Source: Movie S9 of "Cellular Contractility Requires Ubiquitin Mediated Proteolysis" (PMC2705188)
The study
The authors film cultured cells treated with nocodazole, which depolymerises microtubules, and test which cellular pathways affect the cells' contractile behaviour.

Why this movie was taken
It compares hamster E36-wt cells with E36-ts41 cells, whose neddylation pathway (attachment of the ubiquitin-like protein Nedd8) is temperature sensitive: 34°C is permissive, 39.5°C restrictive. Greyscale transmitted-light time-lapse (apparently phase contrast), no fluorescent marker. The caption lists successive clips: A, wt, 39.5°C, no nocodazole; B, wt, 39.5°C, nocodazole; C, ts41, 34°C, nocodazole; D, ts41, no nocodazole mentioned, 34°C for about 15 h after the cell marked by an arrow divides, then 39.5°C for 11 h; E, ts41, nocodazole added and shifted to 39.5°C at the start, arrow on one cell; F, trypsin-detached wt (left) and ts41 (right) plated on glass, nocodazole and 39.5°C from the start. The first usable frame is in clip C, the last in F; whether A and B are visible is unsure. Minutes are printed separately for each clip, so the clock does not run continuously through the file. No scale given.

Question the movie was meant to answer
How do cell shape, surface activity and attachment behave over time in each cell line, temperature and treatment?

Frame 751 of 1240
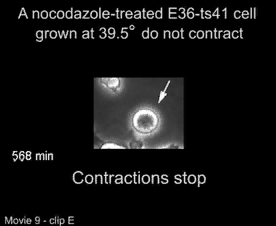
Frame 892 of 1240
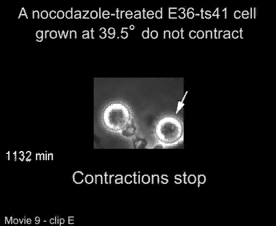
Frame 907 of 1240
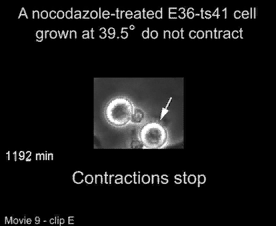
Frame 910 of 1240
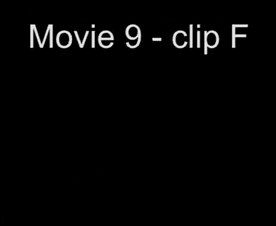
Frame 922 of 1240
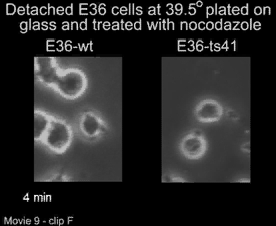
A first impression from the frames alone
A small granular body orbits a quiet spherical ts41 cell in one direction, about once an hour. Seen: the body lies at the neighbour's side at 736 min, above it at 856 and 988 min, below and beside it at 1120 to 1132 min and at its side at 1192 min. The dense frames used for the notes gave roughly three turns in a constant direction from 988 to 1192 min. A small pale granular sphere lies apart near this area at 604 min and may be the same body before docking, which would favour a separate small cell or cytoplast over a budded fragment. Inference: either a loosely attached sphere rotates persistently, implying organised chiral cortical flow or asymmetric traction in a cell whose contractions are said to have stopped, or the body crawls around it. A circulating bleb is less likely given its persistent texture and early attachment.

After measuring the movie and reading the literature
One small cell fragment circles a rounded cell
In one cell of one movie, a small granular body circled a neighbouring cell about three times in three and a half hours, apparently always the same way, starting when that cell had just become a smooth sphere.

First, what limits this. It is one body on one cell. The direction and period need the 4-min frames, which were not available; the texture test for host rotation is weak; and a stationary dark process speaks against the host spinning.

In clip E of Movie S9, a ts41 cell beside the arrowed cell carries a small granular body that circles it. All 18 available frames from 988 to 1192 min show one compact body at the rim. By the smaller arc, 16 of 17 steps are clockwise and one is near zero, giving 3.26 turns at 62.5 min each; random positions give such a run with probability 2e-5. One step reaches 145 degrees, so a faster or opposite orbit remains possible.

The orbit is shorter than first described. A separate shape-changing small cell or fragment docks at about 712 min and stays on the upper side of the host for about four hours. During that time the host changes shape and puts out a stalked lobe. Its rim becomes smooth at about 976 min, ring variation falling from a median of 0.115 to 0.05, and circling starts at once. At the crop edge just before, the pale docked sphere is replaced by a dark mass and a smaller granular body, so identity with the orbiting body is inferred.

What turns is unsettled. For a pair turning together: the host centre moves opposite to the body, and its interior weakly matches when turned by the body's step, which the arrowed cell does not. Against: the recoil is only left-right, the match is 0.09-0.15 against 0.85 for simulated rigid turning, it is not significant over two steps, and the dark remnant of the host's stalk stays put during the first turn. I put pair turning at 0.45 and crawling at 0.35. No cortical flow or force was imaged.

It did not recur: 1 of 6 quiet spheres looked at had a multi-turn orbit. One clip F lobe made a partial turn the other way, which argues against a fixed handedness.

The paper discusses only the arrowed cell; Figs 7, 8, 9, S1 and Table 3 do not show this event. Persistent rotation of adhering cell pairs is already known (PMC10259515). What is left is a single case with a fragment-sized partner on a round cell in nocodazole: a curiosity worth checking at full frame rate, not a demonstrated mechanism.

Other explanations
1. Body crawls around a stationary sphere, about 0.35. For: the docked body was shape-changing before contact; the stationary dark process. Against: texture hint; it did not circle during about 4 h of docking.
2. Aliasing, overlapping the others, about 0.15: the true motion could be counter-clockwise (291 deg per 12 min) or more than one turn per interval. Untested without the skipped frames.
3. Circulating bleb or lobe of the host itself, about 0.1. For: identity is not continuous across frames 832-835; a light streak runs from body to host centre at 865 and 880; the host makes stalked lobes. Against: compact, persistent, granular body.
4. Convection, stage motion or different bodies, about 0.05. Against: one body in all 18 frames, nearby debris stays put where matching was good.
5. Chiral cortical flow as driver, at most 0.1 within the pair reading. Against a fixed handedness: the partial clip F turn runs the other way.

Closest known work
Nearest opened: PMC10259515, cell-pair rotation in zebrafish neuromasts, reviewing persistent rotation of mammalian cell pairs in vitro. Same: two adhering cells turning persistently. Left as new: one fragment-sized partner on an unspread sphere in nocodazole; n = 1.
PMC8982894 (opened): travelling contraction waves in mouse blastomeres and fragments, period 80-150 s; surface waves, not a body.
PMC12849310 (opened): cortical flow in detached Dictyostelium, where attached beads do not move with the flow; warns against inferring cortical flow from an attached body.
PMC4269833, PMC7394549, PMC12387757: abstracts only, chiral flows in worm embryos and nuclear rotation in epithelial cells; not close.
Ten searches were used; none found an orbiting fragment on a rounded cell, which is weak evidence since the search matches titles and abstracts only.

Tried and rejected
Automatic angle from annulus variance failed. Raw texture correlation was dominated by static shading (0.12 at zero shift). Host eccentricity by thresholding merged host with marked cell or body, so it was replaced by ring-radius variation. S9 could not be reopened for the skipped frames. The dark process could not be assigned to cell or glass. Debris template scores were low in several frames, with shifts of up to 9 px there, so debris stability rests on the good matches and inspection. My earlier wording that the clip F lobe only swings to and fro was withdrawn after a closer look.

